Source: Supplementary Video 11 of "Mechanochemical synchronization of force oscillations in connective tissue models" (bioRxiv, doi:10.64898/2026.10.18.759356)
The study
The authors embed multicellular fibroblast spheroids in 3D collagen gels, film them for about a day, and use drugs to test how the cells' force machinery and signalling affect the forces they apply to the gel and their behaviour in it.

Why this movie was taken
It is part of the tests of the actomyosin contractile machinery. Each spheroid was made from 4000 primary human breast cancer-associated fibroblasts (luminal B tumour) and embedded in 1.2 mg/ml collagen I. Three panels side by side, labelled: left, control; middle, Y27632 (10 µM), an inhibitor of Rho-associated kinase (ROCK); right, blebbistatin (10 µM), an inhibitor of myosin II. Brightfield, 4x objective, focused on the spheroid's equatorial plane; no fluorescent marker. The large dark body is the spheroid; 4 µm beads in the gel serve to track matrix deformation. The printed clock runs from 0:00:00 to 20:00:00 (h:min:s), although the caption says 24 h. The frame interval is not stated for this movie (typically 2 min in the methods). Scale bar 500 µm.

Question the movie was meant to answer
How do the spheroids and the surrounding gel change over time in each condition, and do the inhibitor-treated spheroids differ from the control?

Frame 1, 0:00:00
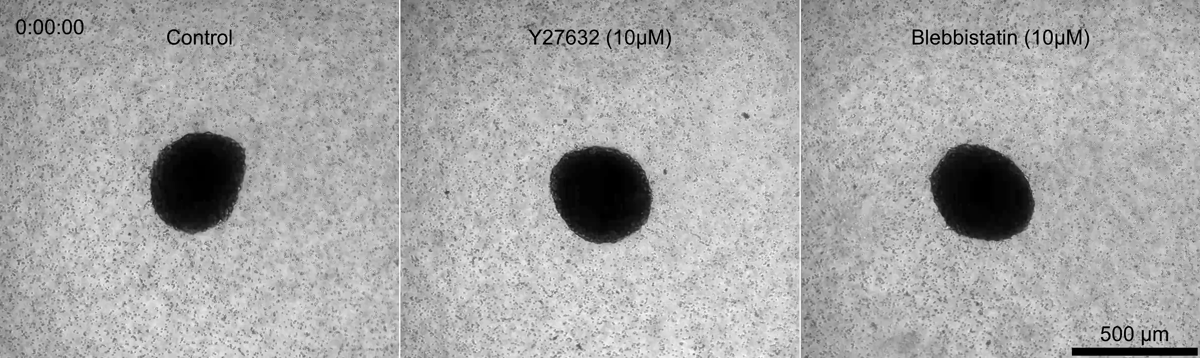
Each spheroid is a compact ball of about 4000 cancer-associated fibroblasts, held together by cell–cell contacts and probably by matrix the cells made themselves, and now surrounded by a soft collagen I network. Fibroblasts normally grip collagen fibres through integrin adhesions, push out actin-driven protrusions, and pull on the fibres with myosin II. ROCK raises that pull by promoting myosin light-chain phosphorylation, both directly and by inhibiting myosin phosphatase. Y27632 therefore weakens the upstream signal, while blebbistatin blocks the motor itself. Protrusion relies mainly on actin polymerisation, so the experiment can ask whether pulling on the gel and invading it are separable. Beads caught in the network will report the pull by moving with the collagen.

At time zero, the cells have not visibly engaged the gel. All three spheroids are of similar size, roughly 400 µm across, and opaque because many cell layers block the light. Their margins are well defined; in the close-up, the Y27632 spheroid shows rounded surface cells and no strands entering the collagen. Beads lie scattered right up to each spheroid without obvious radial alignment. The slightly angular control and oval blebbistatin spheroids probably reflect how they formed or were embedded, so no drug effect can be read yet.

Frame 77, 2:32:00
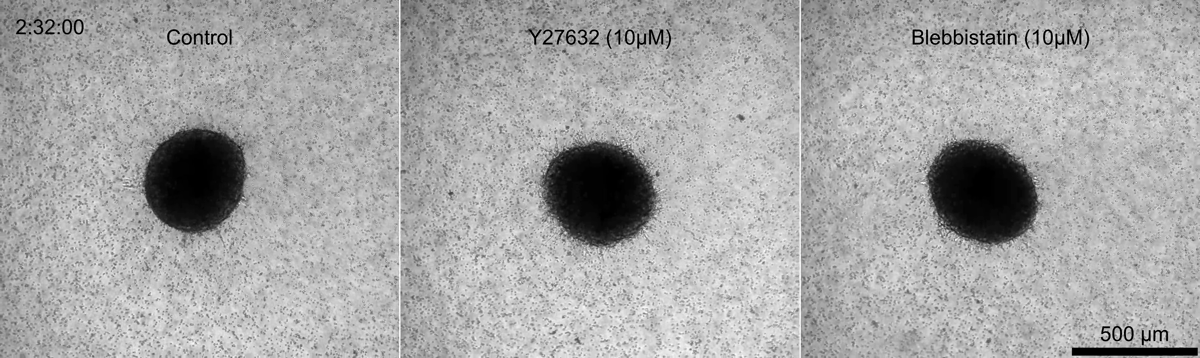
Surface fibroblasts in all three conditions have begun engaging the collagen, so neither inhibitor prevents protrusion at this dose. In the Y27632 spheroid, the margin roughens by about 0:48 and becomes a dense halo of short, fine, radial processes by 2:08. The blebbistatin spheroid grows a similar fringe, while the control sends out thin, straight strands that look sparser. This fits protrusion driven mainly by actin polymerisation, with low contractility probably reducing retraction.

The control loses its angular corner and rounds up, probably through surface tension from contractile, adherent cells, whereas the blebbistatin spheroid stays oval. All three bodies widen by about 6%, so this early swelling or spreading does not depend on the drugs; only the extra fringe makes the Y27632 spheroid look wider.

Pull already separates the conditions. Control cells draw the gel inward from the first minutes, before strands are visible, at more than 20 µm per hour. By 2:32, gel 400–600 µm from the spheroid centre has moved inward by about 60 µm in control, 20 µm under Y27632 and only 4 µm under blebbistatin. Both drugs therefore weaken traction, blebbistatin more so, while protrusion continues.

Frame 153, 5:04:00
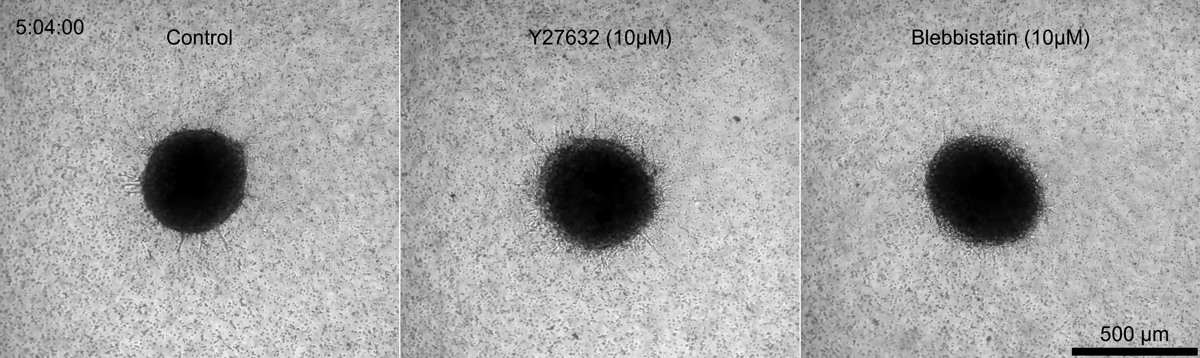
Fibroblasts are turning their early protrusions into longer radial extensions, and the Y27632 cells are doing so most vigorously. Their short fringe persists, but from about 3:20 individual processes lengthen, reaching roughly 100 µm by 5:04. Some are probably whole elongated cells starting to leave, though no detached cell is evident. The control also sends long, thin strands into the gel, but fewer, from a body that keeps a sharp, compact edge. Blebbistatin cells retain a fuzzy, mostly shorter fringe on a spheroid that is still oval and slightly larger.

All three spheroids keep pulling: the surrounding gel moves inward by about 40 µm in control, 19 µm under Y27632 and 6 µm under blebbistatin in this interval. Outgrowth therefore does not simply follow pull, because the strongest puller has the sparsest strands. Nor can the shorter blebbistatin fringe mean that its contractility is less inhibited; the opposite is seen. Lower contractility probably loosens surface cells and favours thin protrusions, but some myosin II activity, left by ROCK inhibition, may help processes grip the collagen and lengthen.

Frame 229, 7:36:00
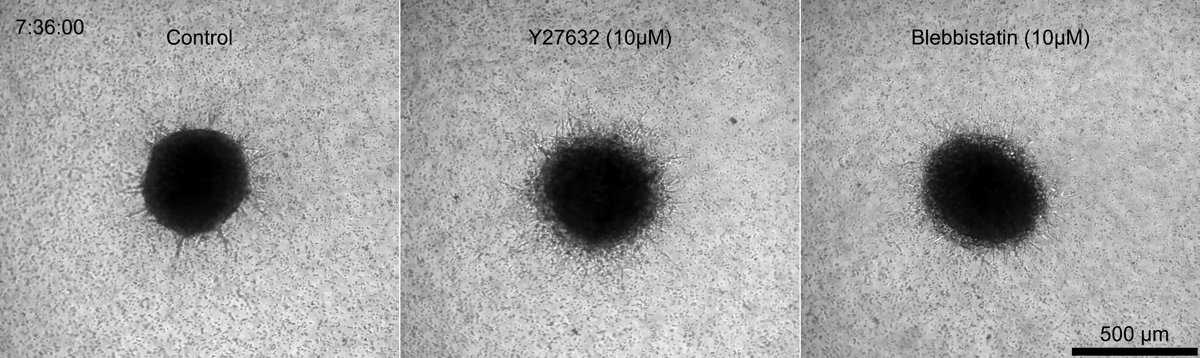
Control fibroblasts have begun to change their pull together. From about 5:50 the steady inward motion of their gel is broken by brief outward recoils; at about 6:56 the gel on every side springs back by about 6 µm within four minutes and is then drawn in again. The spheroid is probably dropping and rebuilding tension as a unit. Recoils under Y27632 are smaller, up to about 2 µm, and none is clear under blebbistatin. Net inward motion is about 28, 14 and 6 µm respectively.

Surface fibroblasts under Y27632 are loosening as a layer. By about 6:20 to 7:12 the compact body grades into a semi-transparent rim, and by 7:36 a dense, tangled corona surrounds a slightly angular dark core. Its rim cells are probably less tightly packed; weakened cell–cell tension and outward movement could both contribute.

The blebbistatin fringe also lengthens and thickens, narrowing its lag. Near it, a small refractile spindle, probably a single detached cell, moves freely about 100 µm beyond the fringe.

Control cells keep a sharp margin, but their strands become more numerous and sturdier. Several have broad, tapered bases, suggesting that cells elongate or follow one another outward under tension.

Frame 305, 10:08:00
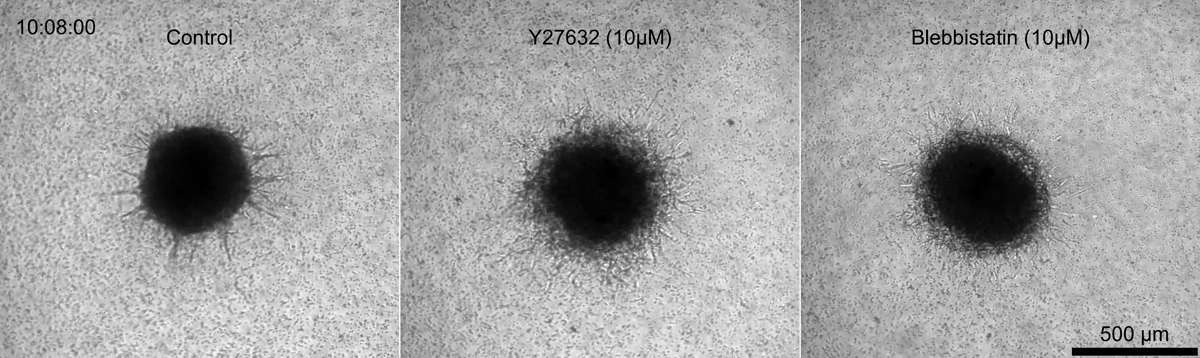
Control fibroblasts are now pulsing repeatedly. Their gel recoils outward by about 4–5 µm, on all sides, near 7:56, 8:28, 9:00 and 9:56, and is pulled back within minutes, so tension probably falls and recovers across the whole spheroid. Y27632 cells still pulse, usually more weakly, the largest recoil reaching about 4 µm at 9:56; blebbistatin cells show no clear all-round recoil. ROCK therefore strengthens these pulses but is not strictly needed for them.

Blebbistatin-treated surface cells are loosening as a layer, as the Y27632 cells did earlier. The change starts on one upper flank around 8:00 and spreads, so that by 10:08 a granular, semi-transparent rim partly surrounds the dark oval core. Their gel moves inward least of the three, so the later onset is not explained by weaker inhibition of contractility. The detached spindle nearby wanders through the gel without a visible tether.

Under Y27632, the rim broadens and becomes patchier around an irregular core. Spindle-like processes reach farther into the collagen, and some look like whole elongated cells.

Control cells lengthen and thicken their strands while the body between them stays dark and sharp. They are invading too, probably as tethered cells or short files under tension.

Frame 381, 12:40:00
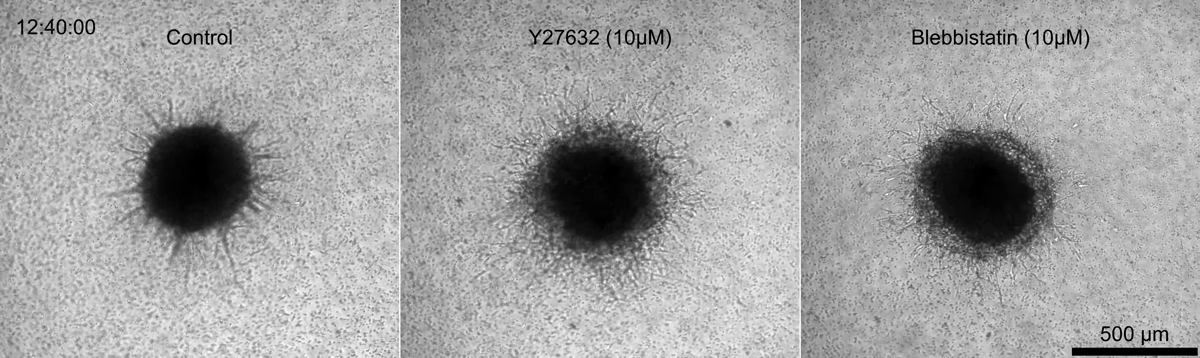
Blebbistatin-treated fibroblasts are spreading outward as a loosened mantle. The granular rim now almost encircles the oval core and is widest on the flank where it began. It widens mainly because its outer margin advances, by about 15 µm on average, while the core edge barely recedes and the core remains slightly wider than the whole spheroid was at the start. The rim therefore lies mostly outside the original margin, so cells have probably moved or spread into it rather than the core merely unpacking. Many rim cells look small and refractile, suggesting that loosening does not by itself make a cell elongate. Longer, branched processes meanwhile extend into the collagen, and the detached spindle moves farther out.

Under Y27632, the rim and corona persist, with modest further lengthening of spindle-like processes.

Control cells thicken their tapered strands while the body stays opaque and sharply bounded. They also keep pulsing, with recoils of about 3–5 µm until about 11:50, and draw the gel inward by a further 25 µm or so. The gel moves about 10 µm under Y27632 and only 2 µm under blebbistatin, yet the blebbistatin mantle still expands. Its outward spread therefore needs little pull on the gel.

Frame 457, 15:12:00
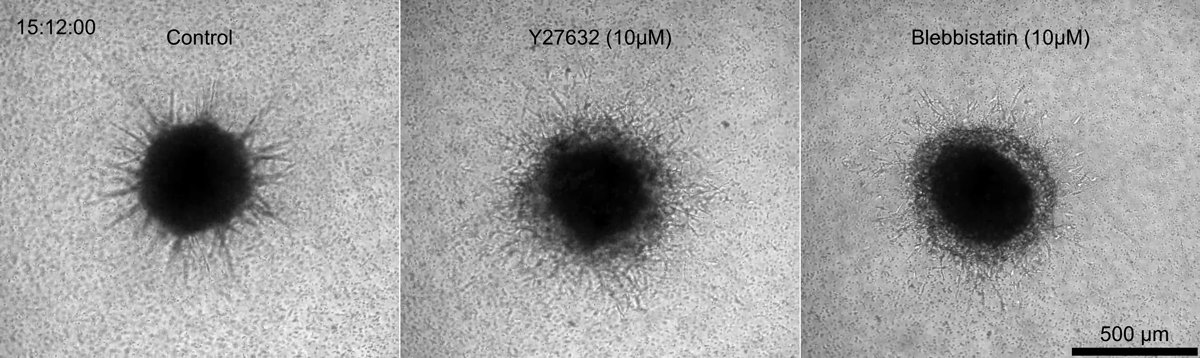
Control fibroblasts are now invading more vigorously, which weakens any reading that intact contractility simply holds cells back. Strands multiply around nearly the whole margin, and some on one flank grow from roughly 100 to 170 µm, yet the body widens only slightly and keeps its opacity and sharp edge. Cells are therefore probably elongating or moving out in files while those behind stay cohesive. A small shoulder on the upper edge sends out fine, straight, nearly parallel lines; these could be thin cell extensions or collagen bundled by traction, which brightfield cannot separate. Large pulses are rarer here, with one clear recoil of about 5 µm near 14:40, although the gel still moves inward by some 20 µm. Vigorous invasion therefore does not need frequent large pulses.

Under Y27632, the corona extends in tufts and the dark core becomes more angular without clearly shrinking. Blebbistatin cells have a granular rim all round, with longer, branching processes beyond it, around a steady oval core. The gel moves inward by only about 6 and 3 µm. Both treated spheroids thus continue to put cells outward on much reduced pull, so strong traction seems to shape how cells leave rather than whether they can.

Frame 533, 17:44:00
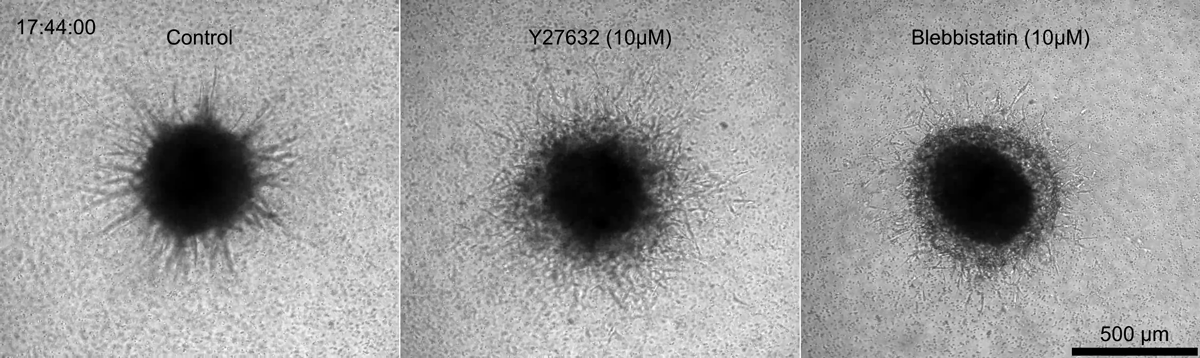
Control fibroblasts keep invading from a cohesive body: strands lengthen gradually, the longest now reaching more than 200 µm, and thicken at their bases, while the body stays opaque and its dense core barely changes in diameter. The upper shoulder sharpens into a tapered peak feeding a thicker stem, and strands on the lower flank become denser. Several cells are probably entering the collagen along shared tracks there, perhaps following fibres aligned by traction or channels opened by leading cells, although brightfield cannot separate cells from bundled collagen. Near 16:56 the gel recoils by about 7 µm on all sides, so the spheroid can still change tension as a unit even though its net inward pull is slowing, to about 15 µm in this interval.

Under Y27632, spindle-like processes extend modestly farther, and the patchy rim persists around a ragged core that loses some of its angularity. The blebbistatin spheroid changes least: its granular rim and oval core hold nearly constant while a few processes lengthen. Many rim cells stay small and rounded. Loss of packing is probably not enough for outgrowth; cells must also polarise and grip the collagen. Blebbistatin-treated cells may do this less effectively, since their gel moves least.

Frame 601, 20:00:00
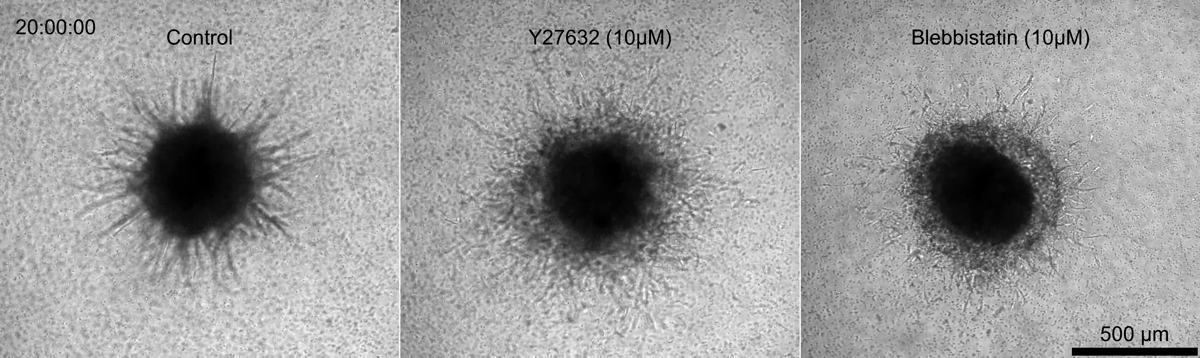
Control fibroblasts are still invading from a cohesive body, now most obviously at the tapered peak, where the thin leading line lengthens to well over 250 µm from the spheroid while its stem darkens. More cells are probably entering that stem behind the leaders, although collagen bundled by their traction could form part of the line. The gel makes its largest recoil, nearly 8 µm, around 17:48 and further ones to about 19:30, while net inward motion slows to 5–10 µm. Tension is therefore still pulsing, but gains little more gel.

Under Y27632, the corona extends slightly; the core keeps its size but becomes smoother and rounder. The blebbistatin spheroid keeps its oval core and granular rim, with only small gains in its processes. Its detached spindle is now about 550 µm from the centre.

Over 20 hours, gel 400–600 µm from the centre has moved inward by roughly 220 µm in control, 80–90 µm under Y27632 and 30 µm under blebbistatin. Both inhibitors thus reduce pull but allow invasion, with a loosened surface this control lacks. That fits myosin tension organising outgrowth into fewer, sturdier strands. It is tentative, because only one spheroid per condition is shown and another control spheroid in the study pulled strongly yet also loosened.

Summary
Fibroblasts invade collagen by extending actin-driven protrusions, gripping fibres and pulling with myosin II; similar tension probably also holds neighbouring cells together. At 0:00 all three spheroids were compact. By about 2:30 surface cells in every condition had sent processes into the gel, most densely under Y27632, so neither drug blocked protrusion at 10 µM. Pull already differed: the gel moved inward by about 60 µm in control, 20 µm under Y27632 and 4 µm under blebbistatin.

Control cells invaded from a cohesive body. It widened slowly but stayed opaque and sharply bounded while sparse strands (5:04) became numerous, thick and tapered (15:12), the longest exceeding 250 µm by 20:00. From about 5:50 its gel also recoiled outward in brief, all-round pulses. Under Y27632, surface cells loosened from about 6:20 into a semi-transparent rim and a tangled corona. Blebbistatin-treated cells followed from about 8:00; by 15:12 a granular rim encircled an oval core, and further change was slight. Both cores kept roughly the size of the starting spheroid, so the rims were added outside them.

Lower contractility probably weakens surface cohesion and lets many fine processes form, whereas intact contractility favours fewer, sturdier strands.

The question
The movie answers largely, for one spheroid per condition. The treated spheroids differ from control in appearance: 10:08, 15:12 and 20:00 show loosened rims in both, against a sharp control body with discrete strands. The drugs also differ from each other, Y27632 loosening earlier and giving the more tangled corona (5:04, 10:08). The rim is less secure as a drug effect: one other control spheroid in the study (SI Video 12) pulled strongly yet formed a loosened rim by 16:00, while another (SI Video 1) stayed compact.

The gel response is clear. Over 20 hours, gel 400–600 µm from the centre moved inward by roughly 220 µm in control, 80–90 µm under Y27632 and 30 µm under blebbistatin. Control recoils reached 5–8 µm within four minutes; those under Y27632 were usually 1–4 µm, and blebbistatin allowed almost none. Weaker force is the likely cause, but converting displacement to force needs a model of the collagen, and replicates are needed.

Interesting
1. Pull and invasion come apart. Blebbistatin-treated cells pull least yet build a rim of small, rounded-looking cells outside the original margin, and a spindle, probably a detached cell, travels to about 550 µm from the centre. Losing cohesion may let cells spread outward without strong traction, but may not suffice for most to polarise and leave. Appearance: fairly sure; meaning: tentative. Test with membrane, cadherin, fibronectin and viability labels.

2. Y27632 leaves more traction than blebbistatin, including pulses. ROCK-independent myosin activation, such as by MLCK, or incomplete ROCK inhibition could sustain it; 10 µM blebbistatin exceeds the 0.5–5 µM half-inhibitory range reported for vertebrate non-muscle myosin II [PMC4886532]. Ranking in this movie: sure; cause: uncertain. Test with dose series, phospho-myosin staining, combined ROCK and MLCK inhibition, and calcium imaging during pulses.

3. A control shoulder sharpens into a peak with a long, straight line (15:12 to 20:00). Leader cells and traction-bundled collagen may reinforce each other. The shape is clear; the composition is unknown. Test with collagen reflection imaging, mosaic cell labelling and laser cutting of the line to measure recoil.

